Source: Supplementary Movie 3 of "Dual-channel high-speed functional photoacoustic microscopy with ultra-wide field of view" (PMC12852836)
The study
The authors build a photoacoustic microscope in which one water-immersed hexagon scanner steers two laser beams and the returning sound waves, and try it on mice, glassfrogs and zebrafish.

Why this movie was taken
It is the zebrafish test. Several wild-type (Ekkwill) larvae, 8 days post-fertilization, are in an open arena of 22.5 x 24 mm, described as freely swimming; the methods say MS222 (0.01%) was used to slow movement during imaging. There is no fluorescent label: signal comes from tissue that absorbs the laser pulses, such as pigment and blood. Left, "PA images": photoacoustic signal in a black-red-yellow scale (no colour bar). Right, "Trackmate ImageJ": the same view in white, with red discs and ID numbers from the tracking software and coloured lines for tracks; what each line colour means is not stated. A full-field scan takes about 15 s. The printed clock runs from 0 to 885 sec. No scale bar is visible.

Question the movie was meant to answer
Where are the larvae in each image, how do their positions and orientations change over time, if at all, and how well does the software follow them?

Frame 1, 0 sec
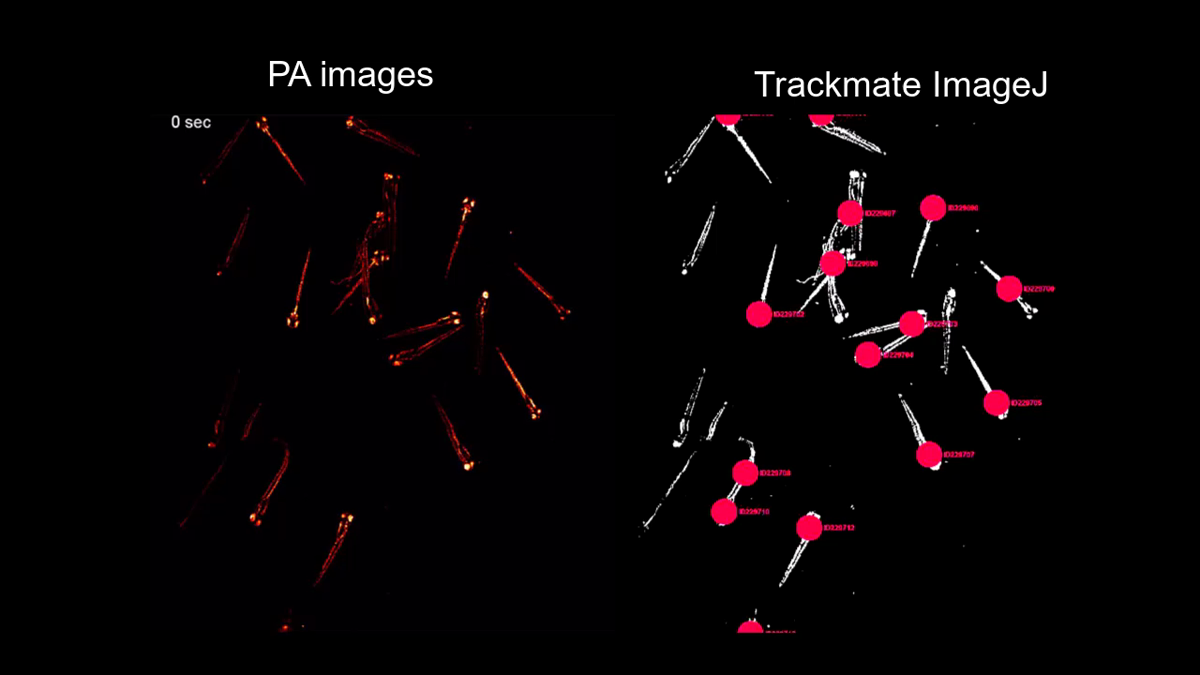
Each zebrafish larva here is a free-living animal that steers by sight and swims by alternating contractions of its left and right trunk muscles. At 8 days larvae normally move in bouts lasting a fraction of a second, separated by rests. MS222 acts mainly on neural rather than muscle sodium channels (PMC4121177), damping the nerve firing that drives those bouts. Since a scan takes about 15 s, the movie can reveal where larvae rest, drift or relocate, but not individual tail beats.

The animals' own absorbers outline them: the brightest spots sit at the head and are most likely the melanin-rich eyes, while the thin lines along the trunk are probably melanophore stripes, perhaps with some blood in the main vessels. Some larvae show two eyes and one midline stripe, as if seen from above or below; others show uneven or merged eyes and two trunk lines, probably because they lie rolled toward one side. Rolling is expected if MS222 weakens the righting reflex (PMC8996001).

About twenty larvae are spread through the arena, facing many directions, with several overlapping in one cluster. Most bodies are straight, consistent with rest or sedation, though one frame cannot establish stillness. One larva has a hooked tail, either a real bend or movement during the scan.

Tracking is already imperfect: several fainter larvae have no disc, the cluster has fewer discs than animals, and the hook-tailed larva apparently carries two. Disc count is therefore not fish count.

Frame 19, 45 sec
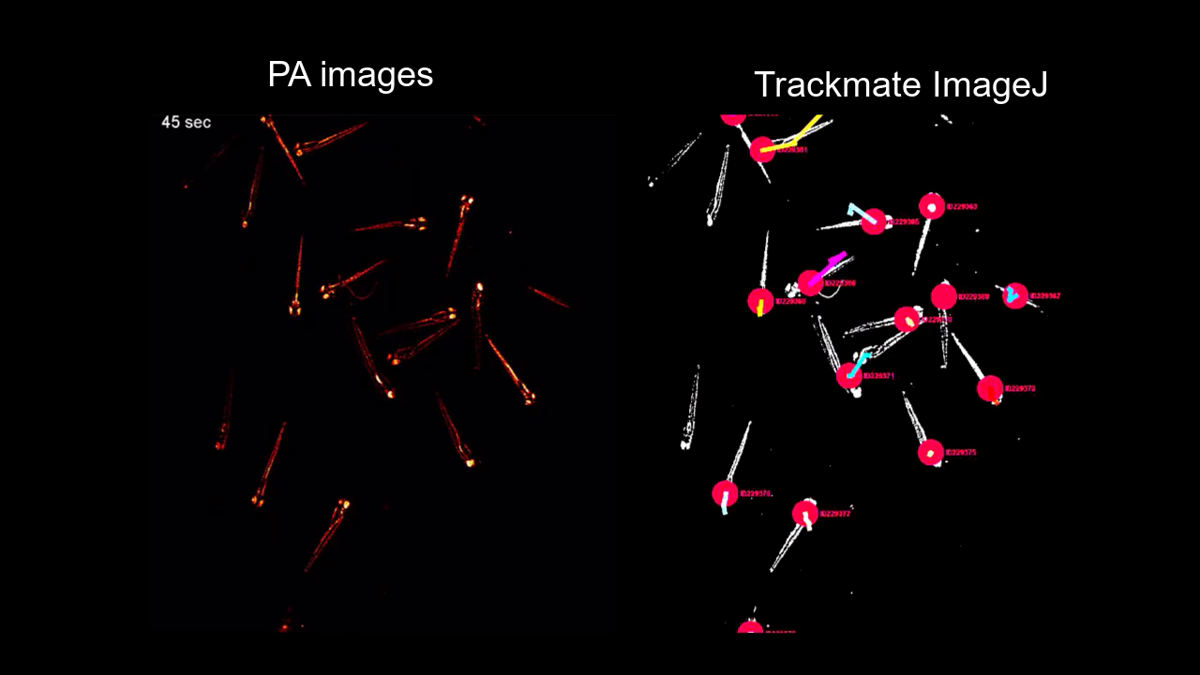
The larvae are only partly quiet: most hold their heading, while a few turn or relocate between scans, as expected if MS222 damps the motor circuits without silencing them. The crowded group breaks up. One larva leaves by 30 sec and a larva appears beside the neighbouring pair, probably the same one. Of the three heads left in the group at 30 sec, only two larvae remain nearby at 45 sec, lying apart and facing nearly opposite ways; the third has gone out of view. Near the arena's top edge, another larva swings from tail-down to tail-up while advancing headward. These changes probably reflect brief swimming bouts, possibly triggered by contact, but no tail strokes are resolved.

Several other larvae shift slightly the same way whatever their heading, some tail-first, which suggests passive drift in the water. An upper-left larva lies about half a body length tailward by 15 sec, much more than its neighbours' drift, so another force or another animal may be involved. The hook-tailed larva is straight by 15 sec, so its bend was transient. Two faint larvae near it are no longer visible; they may have swum off or left the focal depth.

One track jumps from a pair member, still in place, to the newcomer, so that displacement is false. ID numbers run in sequence down the image and restart at new values in each scan, so they appear to number detections; only the lines claim identity.

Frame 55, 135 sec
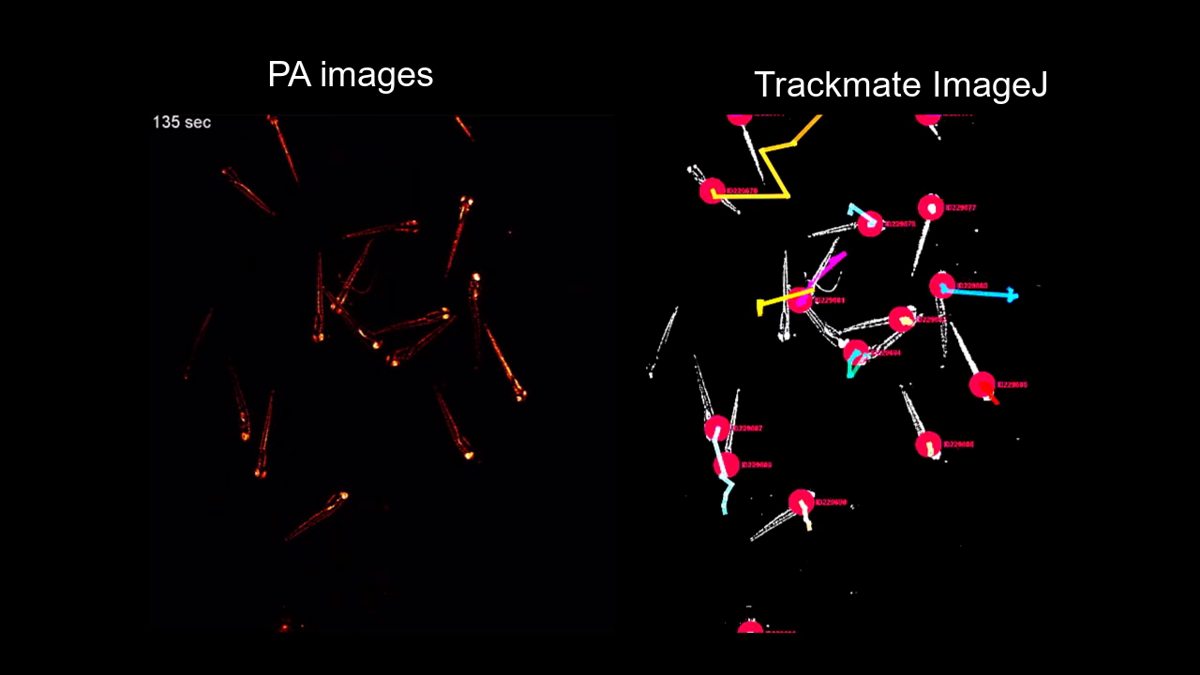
Movement remains episodic and individual: MS222 appears to leave some larvae able to swim briefly while others only drift. Near the top, one larva turns head-down by 75 sec beside another. Both have left those positions by 105 sec, and by 135 sec a larva lies nearby facing up and left, though I cannot tell which it is. After holding still, one central larva is displaced toward its neighbour between 90 and 105 sec. Its whole body moves mainly sideways, tail farther than head, and by 120 sec it has moved slightly headward and swung its tail back. Between 105 and 120 sec a lower-left larva swings its head a little toward a neighbour while its tail tip hardly moves. The first shift could be a weak bout or a push from water or a passing larva; the second may be an active turn, but it is small. Neither is a clear headward swim.

Several head-down larvae in the lower half creep tail-first, which supports drift, since larvae normally swim headward. The lowest fully visible larva pivots with its head almost fixed, perhaps by the same passive force.

Tracks again switch animals. The long line from the faint right-hand larva ends on its neighbour, although both are still in place at 60 sec; other links jump between the central larvae and between the lower-left pair.

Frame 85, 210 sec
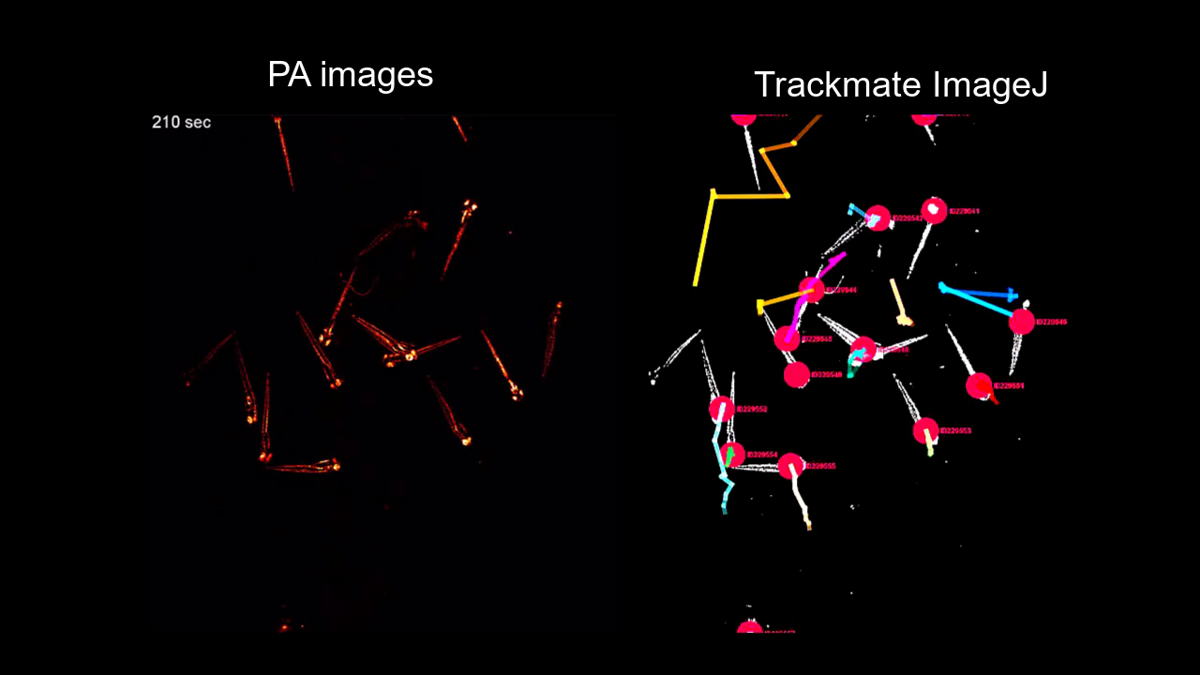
The larvae stay mostly quiet for a minute, then several relocate within one scan, the episodic pattern expected when sedation leaves swimming circuits excitable. Between 195 and 210 sec one long-resting central larva shifts headward and turns. The head-up larva at the group's right leaves its place, while one with similar heading appears about a body length away. The right-facing larva of the crossing group is gone too, so who went where is uncertain. This clustering in time suggests that one animal's bout disturbed its neighbours, by touch or water flow, but no trigger is resolved.

The lower-left pair still creeps tail-first, and the larva below them pivots sideways. Small specks stay fixed meanwhile, which supports real drift over image shift. The upper-left larva moves headward, fades and is gone by 195 sec, probably having left the field or the focus.

From 165 sec its track extends into empty water above the faint left larva, where neither a disc nor a body lies, while the larva itself is still visible elsewhere without a disc. The line therefore records no movement seen in these scans.

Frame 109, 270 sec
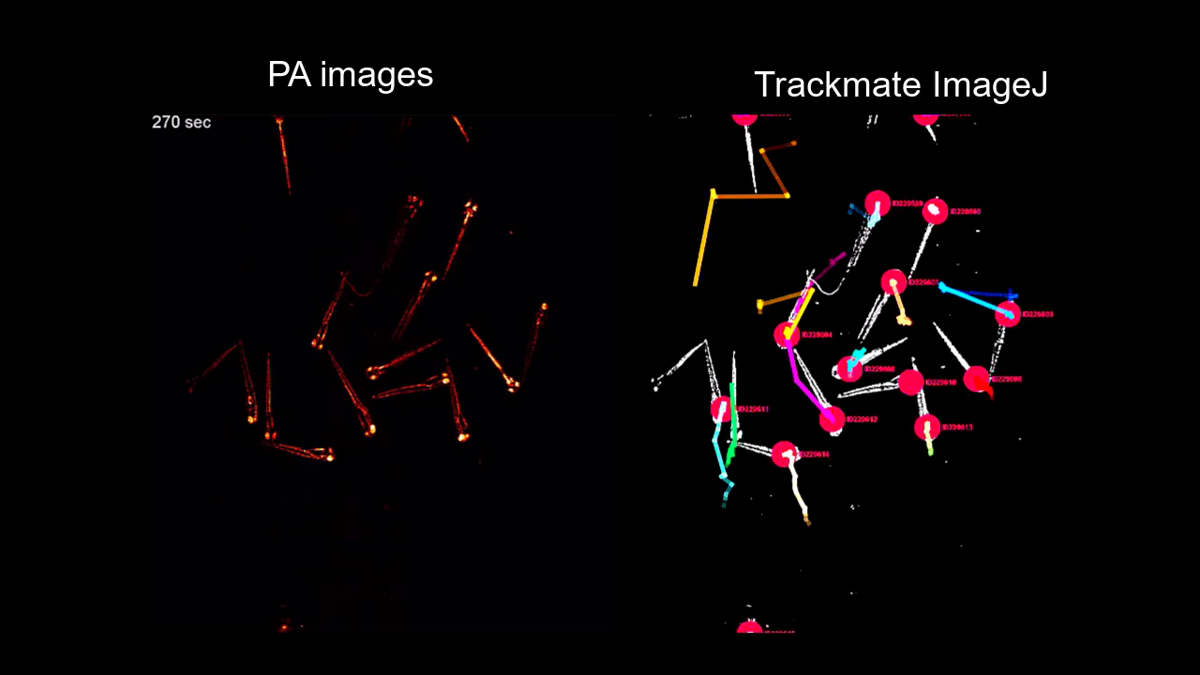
The larvae still show two kinds of movement: discrete steps, probably swimming bouts, and slow passive drift. Between 225 and 240 sec, two central larvae shift down and right, one advancing with only a small change of heading and the other advancing out of the crossing pair as it turns. The latter then barely moves until 255 sec, and by 270 sec has advanced and turned again, its head now at a neighbour's tail. That neighbour's tail has swung aside around a nearly fixed head, as if pushed, though contact is not resolved. The faint upper larva also steepens its heading.

Lower left, one head-down larva keeps creeping tail-first, and its horizontal neighbour pivots, consistent with drift.

By 225 sec a head-up larva appears above the crossing group, well to the left of the spot vacated earlier and nearer to where the missing right-facing larva's head had been. The simplest reading is that the right-facing larva turned head-up there, while the earlier head-up animal is the one now lying farther right. The new larva was not recorded at 210 sec, perhaps because it was moving as the scan passed, so identity remains uncertain.

One track jumps at 225 sec between two central larvae, both still visible, then follows the second's real step. By 270 sec the creeping larva has lost its disc.

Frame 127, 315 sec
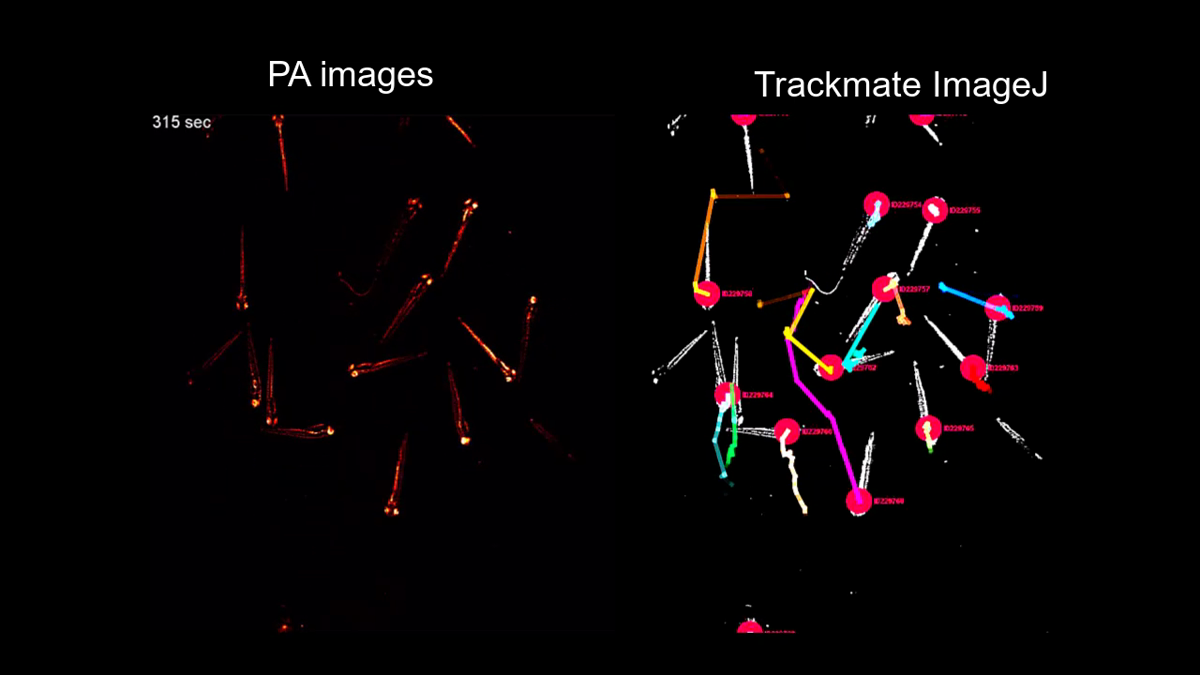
Some larvae still swim in discrete bouts through the sedation, while most drift. By 285 sec, two central larvae have stepped headward: one lies alongside the neighbour to its right, and the lower one turns and advances again by 315 sec after pausing. A third, left-facing, steps headward by 300 sec.

The larva now alongside its neighbour has its tail near that of a head-down larva, whose tail shifts toward it, then swings back by 315 sec once it has gone; the head barely moves. This is probably passive pushing by contact or water flow. A faint larva appears at lower right as that swimmer vanishes, probably the same animal.

By 285 sec a head-down larva appears at left just as a central one vanishes; whether these are the same animal is uncertain. The lower-left pair creeps tail-first and the horizontal larva sideways, extending the drift.

Tracking errors cascade. The left newcomer's disc falls exactly at the end of the line left hanging since 165 sec, so TrackMate joins it to the upper-left larva last marked at 150 sec, across 135 s without a detection. The vanished central larva's track instead goes to the left-facing one, whose own track jumps to a near-stationary neighbour. The lower swimmer's track follows real steps.

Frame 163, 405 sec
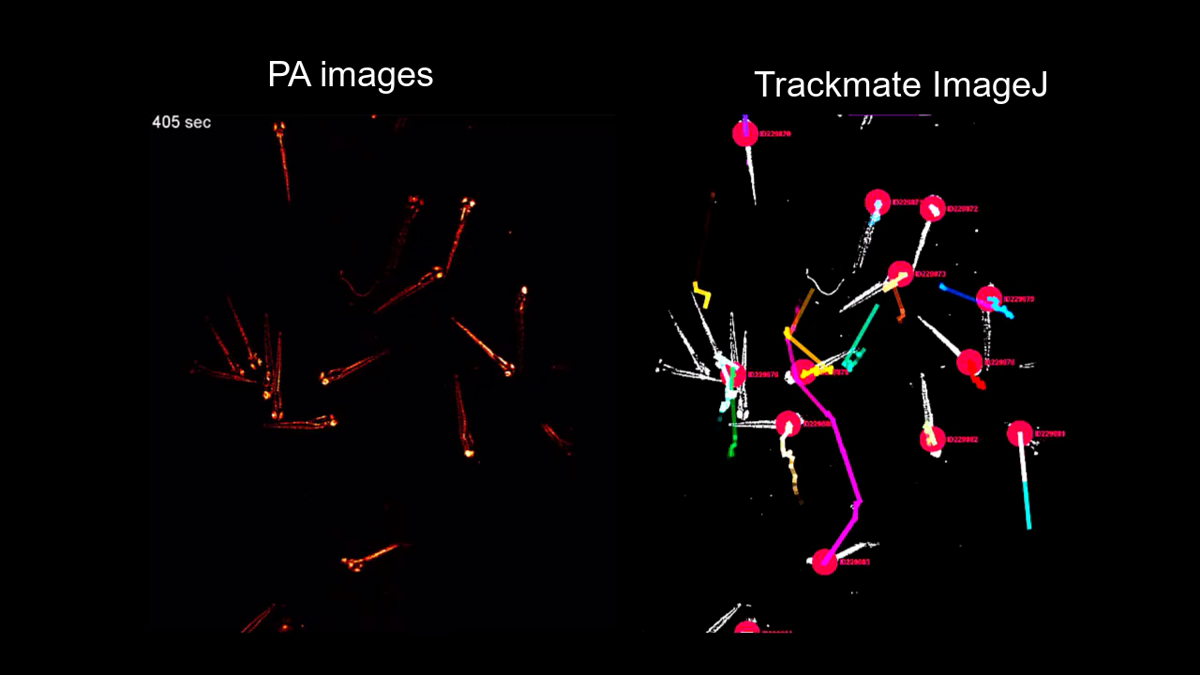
The larvae move in a burst after a lull, and a new cluster forms at left. The burst starts by 375 sec: the resting head-down larva's place is empty and two head-down larvae lie close by. The likeliest reading is that the resting larva has stepped about half a body length headward, and the faint larva that vanished from the upper-left edge has arrived behind it. The advanced head now meets the tail of the faint left larva, whose tail has swung down around a nearly fixed head, so contact probably pushed it. By 390 sec both bodies slant head-first into the lower-left group, and the tail swings lower still.

In that second scan, an upper central larva turns and advances, and two lower ones step headward. By 405 sec the lowest has advanced again and turned left. These look like swimming bouts through partial sedation; a shared disturbance is possible, but none is visible. The lower-left pair still creeps tail-first, as drift predicts.

TrackMate follows the lowest swimmer well, but at 375 sec the resting larva's track continues onto the arrival, and by 390 sec one disc marks the new cluster. At lower right, a track links intermittent faint signals whose identity is uncertain.

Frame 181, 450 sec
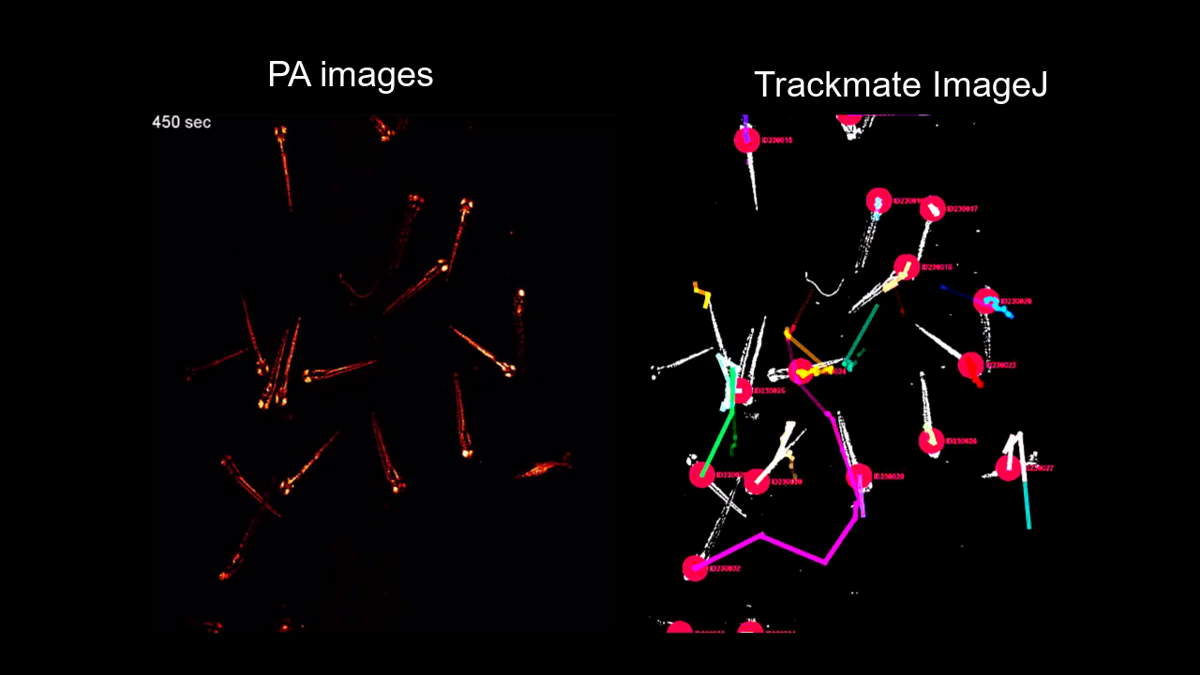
The larvae's swimming bouts are now concentrated in the lower-left group, whose breakup fits activity passed between neighbours by touch or water flow. At 420 sec one of the slanted arrivals is gone from its place and a down-right-slanting larva lies with its head by the horizontal larva's tail, probably the same animal. Its tail overlaps the faint left larva's lowered tail, so the two read as one long curve. The horizontal larva has pivoted head-up. By 435 sec it has left that place, and by 450 sec several bodies occupy previously empty water below. In other work, local flow sensed by the lateral line triggers swimming bursts in larvae (PMC3343021); here the order suggests a trigger but does not prove one. The faint left larva's tail swings back up around a nearly fixed head as crowding eases, which supports passive pushing. Most upper and right-central larvae barely change, so the disturbance looks local.

TrackMate follows the lowest swimmer's advance at 420 sec. By 450 sec its link to a down-facing larva is doubtful, because another larva lies directly ahead along its former heading. The horizontal larva's track apparently switches to the arriving animal. Another larva enters at the top edge.

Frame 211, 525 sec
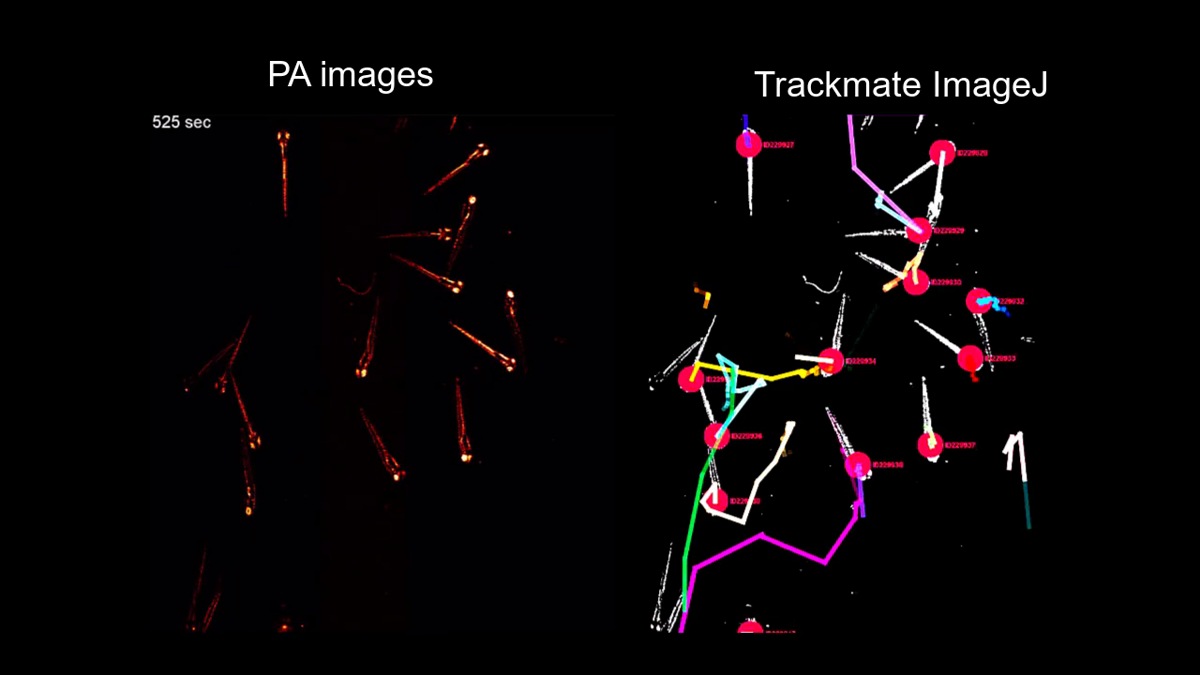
The larvae's bouts now continue in two places, and the upper group weakens the idea that touch reliably sets them off. The larva entering at the top swims in by 465 sec until its head overlaps the faint head-up larva's, yet that neighbour stays put through 510 sec as the newcomer turns right. By 525 sec the newcomer has advanced again, and a right-facing body replaces the faint larva, probably the same animal after a turn. MS222 may blunt sensory or motor responses, or the two may lie at different depths.

The larva below also steps headward at 465 sec until its head reaches the trunk of the other head-up larva. That neighbour keeps its place but changes from two eyes and one stripe to merged eyes and two trunk lines: it has rolled without swimming, as a touched, poorly balanced larva might. The larva below then pivots slowly around its head and turns faster by 525 sec.

The lower-left group rearranges by 465 sec. There one larva turns head-down by 480 sec, creeps tail-first, then edges forward. Others reach the bottom edge. By 525 sec two touching larvae, one left-facing and one head-down, have both gone, and head-down larvae appear on either side, probably the same animals. Right-hand larvae mostly rest.

TrackMate follows the lower-left turn, but the left-facing larva's track jumps away at 480 sec while it is still there. By 525 sec a still-visible upper larva's track has jumped to the newcomer.

